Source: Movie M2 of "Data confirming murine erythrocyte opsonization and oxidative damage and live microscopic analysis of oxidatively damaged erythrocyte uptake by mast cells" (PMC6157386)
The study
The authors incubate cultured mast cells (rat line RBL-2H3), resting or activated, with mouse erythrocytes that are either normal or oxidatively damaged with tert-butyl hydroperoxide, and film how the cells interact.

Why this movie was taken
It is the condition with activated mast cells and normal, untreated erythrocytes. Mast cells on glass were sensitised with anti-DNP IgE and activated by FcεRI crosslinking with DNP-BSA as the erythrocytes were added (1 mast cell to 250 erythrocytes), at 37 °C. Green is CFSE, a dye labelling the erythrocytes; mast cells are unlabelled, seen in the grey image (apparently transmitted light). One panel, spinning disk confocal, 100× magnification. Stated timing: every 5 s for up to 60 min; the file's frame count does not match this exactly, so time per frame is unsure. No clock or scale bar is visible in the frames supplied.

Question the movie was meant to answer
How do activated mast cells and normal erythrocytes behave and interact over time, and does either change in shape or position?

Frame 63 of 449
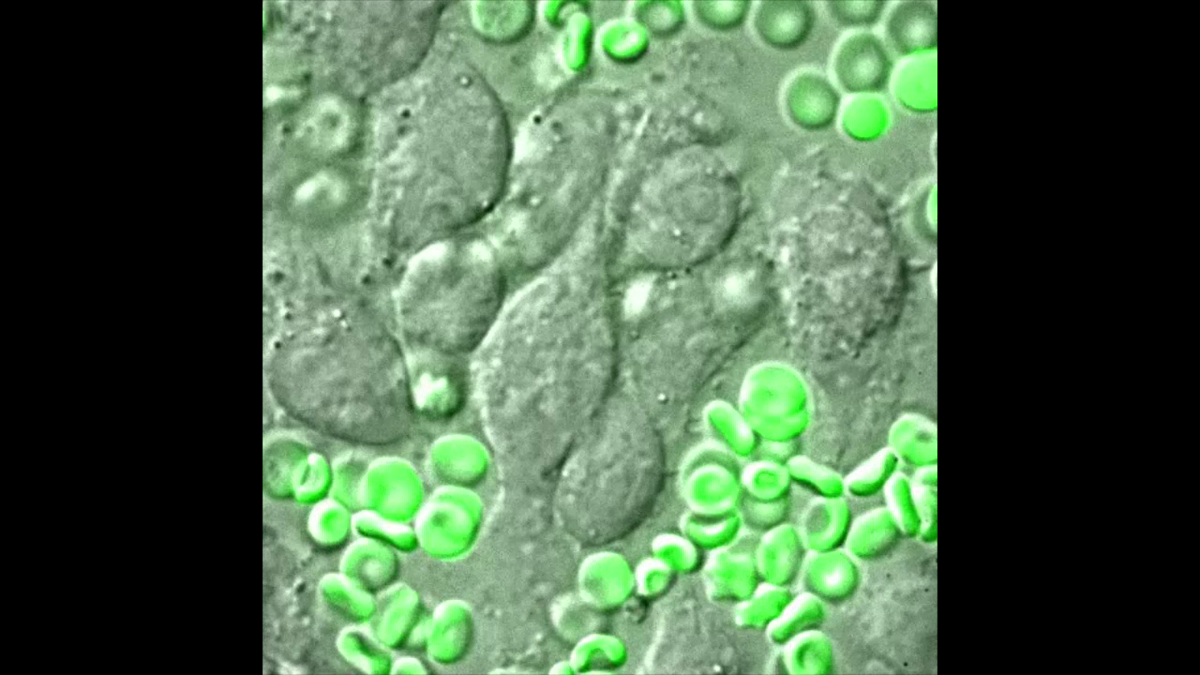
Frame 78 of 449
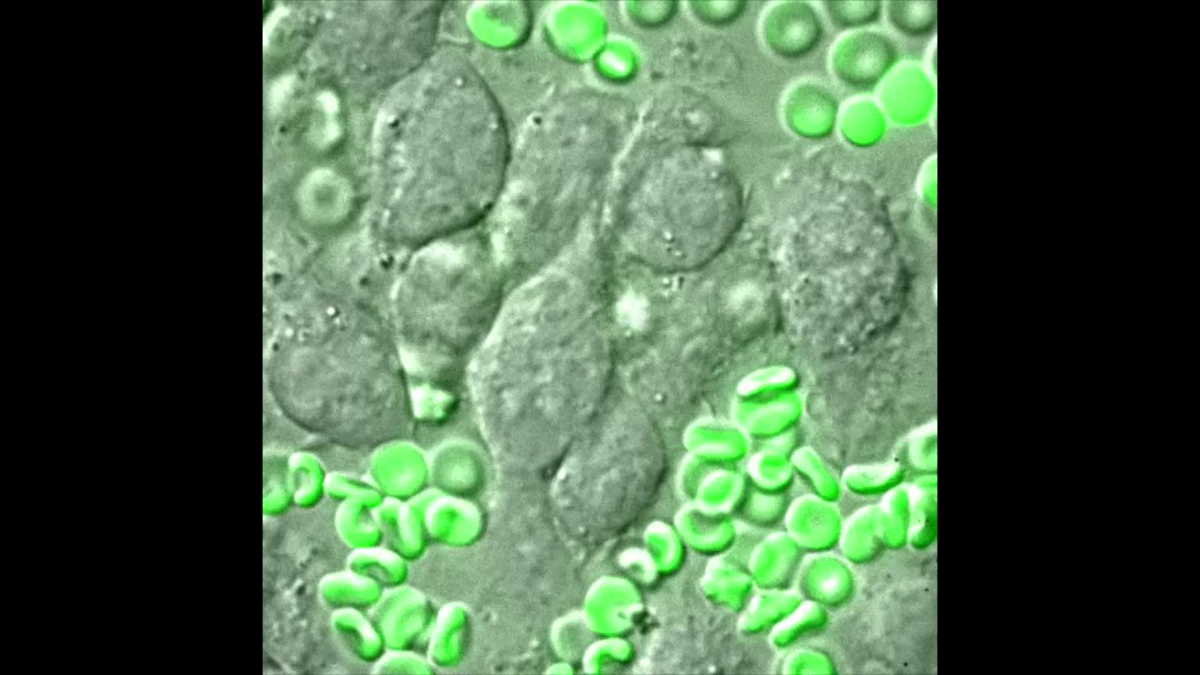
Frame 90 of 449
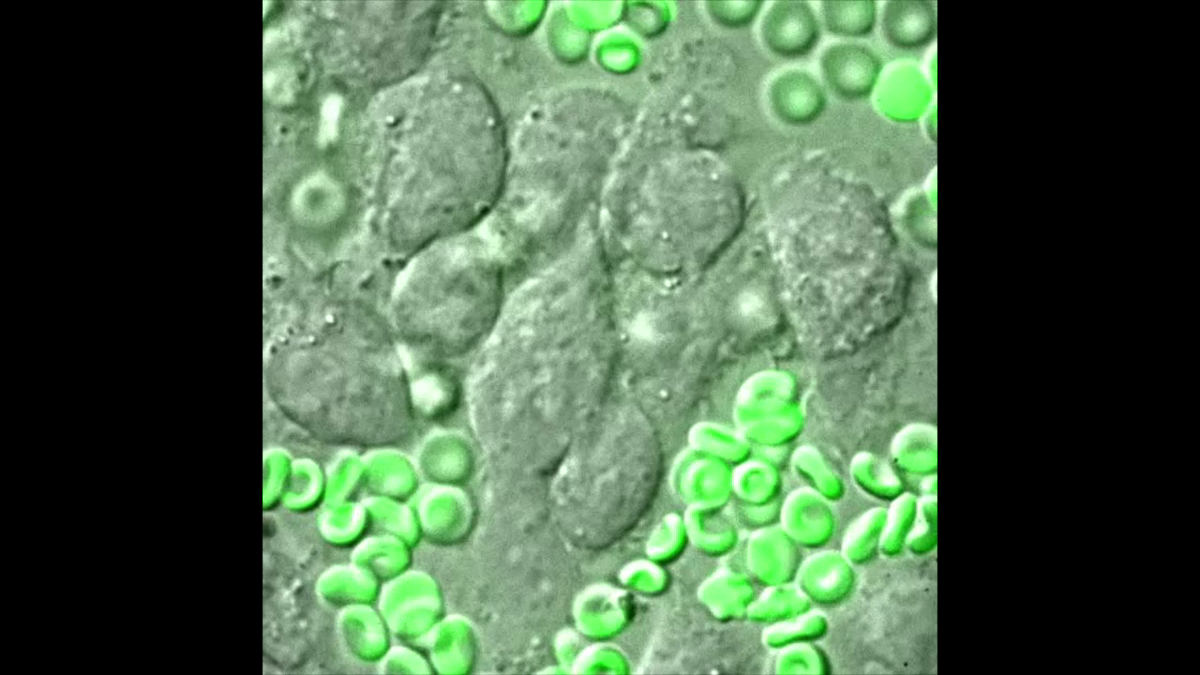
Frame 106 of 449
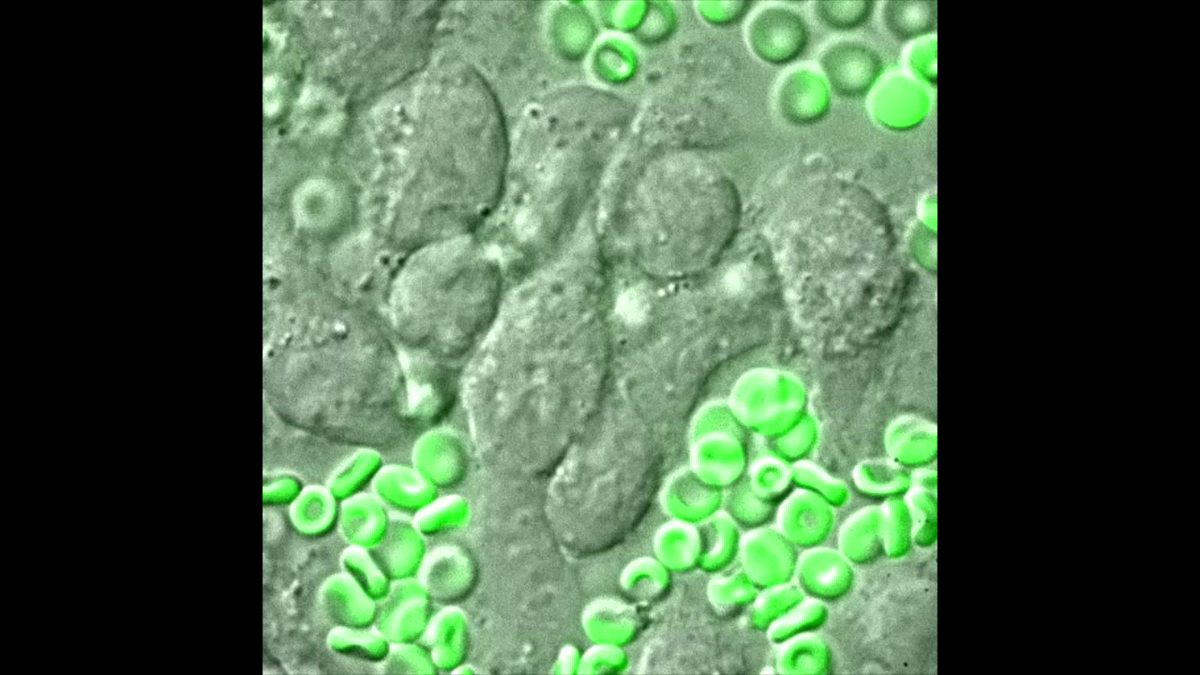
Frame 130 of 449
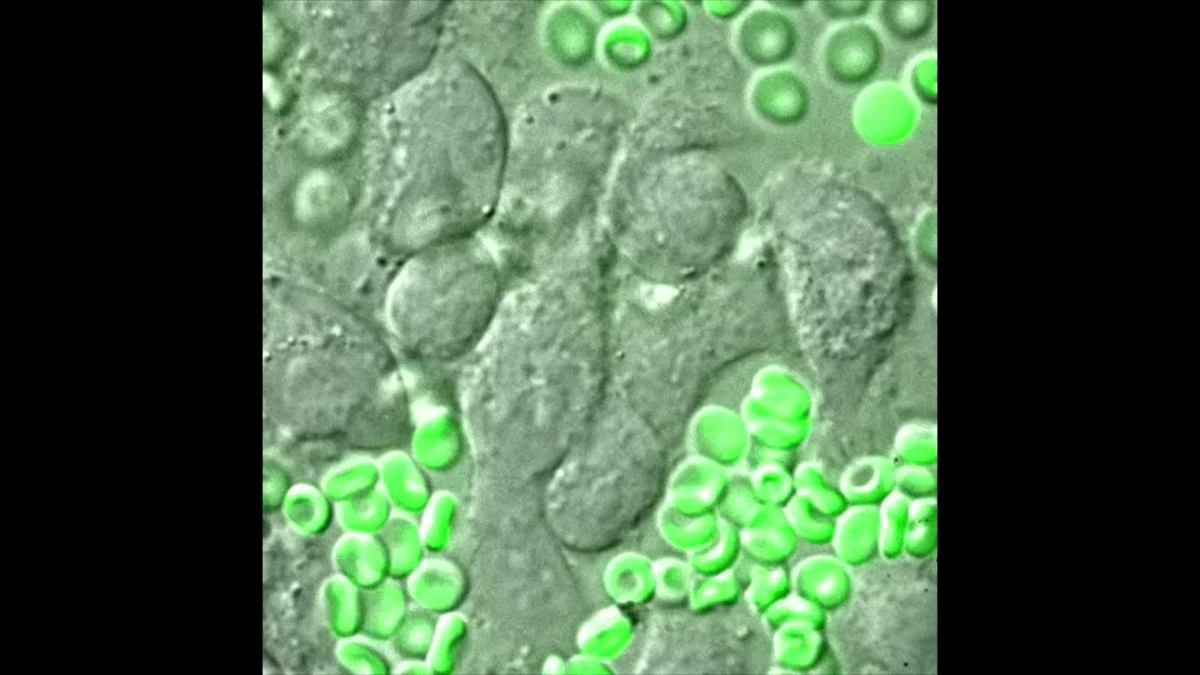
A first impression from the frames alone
The second cell to lyse is wider than its disc-shaped neighbours, so a simple swollen sphere does not fit. Seen: this undimpled cell looks clearly wider than the face-on discs around it (frames 63-181), while the first cell to lyse was smaller than they are. Established: a disc that swells to a sphere at constant membrane area becomes narrower face-on, because erythrocyte membrane hardly stretches. Inference: the small cell fits a sphere near its limit. The large one is more likely a flattened cell spread on the glass, an unusually large cell such as a reticulocyte, or two fused cells. The two lyses may therefore have different causes, such as osmotic limit versus adhesion strain or photodamage. This weakens the notes' single swell-then-burst account.

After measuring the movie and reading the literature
Second bursting red cell is large, not exceptional
The second red cell to burst is too wide to be an ordinary disc blown up into a ball, but measured fairly it is only as wide as many flat discs around it, and nothing seen shows that it burst for a different reason from the first.

What could not be tested comes first: cell height (no z-stack), reticulocyte identity (no stain), dye content (display clipped) and the cause of lysis. One test went against the observation. Measured with the same grey-image operator, the large cell is 57.1 px (14 of 14 frames) and the flat discs of its group 57.3 px (49 measurements of a few cells). It is not clearly wider than its disc-shaped neighbours; part of that impression comes from its bright, clipped green and from comparing focused with unfocused edges. One cell elsewhere in the field is wider, at 61.8 px.

What survives is narrower. The first cell to burst is smaller, 45 px in 8 of 8 frames, and the second is 1.27-1.33 times its width. The large cell also exceeds one in-focus dimpled disc, 53 px in 9 of 9 frames, by 8-12%. Because membrane hardly stretches, a 53 px disc should become a sphere about 45 px wide. The small cell fits. For the large cell to be such a sphere, its parent disc would need to be about 67 px, above any disc-like cell fitted. So "ordinary disc swollen to a sphere" fails for 1 of the 2 cells.

I favour one large cell, perhaps a reticulocyte. A fair rival is a large disc that had lost its dimple but was not yet a sphere: a cell in the place of the measured disc looks undimpled late in the movie while still 52-53 px wide. A film-thin cell is unlikely, since it is sharp and bright where flat discs are dim. Fusion predicts a somewhat larger ratio and was not seen. The ghosts keep the size order (about 56 against 43-46 px) but with noisy edges. M3 holds one wide, lobed, deformable cell that keeps its dye.

Different causes of lysis are neither shown nor excluded. Both cells empty within about 1-3 acquired frames. Fig. 6 shows later rounding and loss of most erythrocytes in this field, so one field-wide process is the simpler account, but neither early cell was seen swelling and the process itself is unknown.

The source prints the cell in Fig. 6 without comment. Nearest opened work is on reticulocyte size and shape; reported reticulocyte resistance to lysis counts against my preferred reading. One cell, ordinary biology, low interest.

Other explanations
(a) An ordinary large disc that had lost its dimple but was not yet a sphere, and burst early: about 25%. For: L's width equals flat discs; a cell in disc A's place looks undimpled at frames 397-423 yet is still 52-53 px wide (3 of 3 frames; identity likely, not tracked), so losing the dimple need not mean narrowing. Against: osmotic lysis would be expected at the sphere. If this is true, early bursting by strain or light, the reader's idea, stays open.
(b) Two fused cells: about 10%. Predicts L/S 1.41; measured 1.27-1.33. No fusion seen; L entered already formed.
(c) Thin cell spread on glass: about 10%. Against: focus, brightness, drift among neighbours. No z-data.
(d) Bloom, clipping or focus explaining the visual impression of 'clearly wider': partly true. L's excess over flat discs vanishes by a fair DIC measure. It does not explain L against S or L against disc A.
(e) Ordinary disc swollen to an equal-area sphere: fits S; rejected for L unless its parent disc exceeded all those fitted.
(f) Photodamage or CFSE load: not testable; no unlit field, dye clipped.

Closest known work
PMC6157386 (opened): source; prints the cell and the later loss of erythrocytes without describing either.
PMC6050374 (opened, passages): nearest biology. Reticulocytes are multilobular, larger, and lose up to 20% of membrane on maturing. Same: a large undimpled red cell. Differs: no marker here, and the area implied if L is a sphere is larger.
PMC7955053 (opened, passages): young human reticulocytes are the most osmotically stable enucleated red cells. Differs: L lysed before the bulk.
PMC8953437, PMC8778525: search listing only, not opened.
Left as new: only this individual pair of lysing cells and their sizes; no new principle.

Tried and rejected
My first L-versus-disc DIC comparison mixed two edge operators; redone with one operator, the excess over flat discs disappeared. Frame-188 contraction: 5 px by a check, none by a check, about 1 px by; dropped. Ring fit on intact cells off-centre. Rise operator fails on L's ghost. Watershed census merged touching cells. CFSE content test impossible, clipped. Several lower-group fits in a check have residuals above 2 px and are not used. Lyses across the whole field were not counted. Searches on photohaemolysis and mouse single-cell lysis found nothing close.

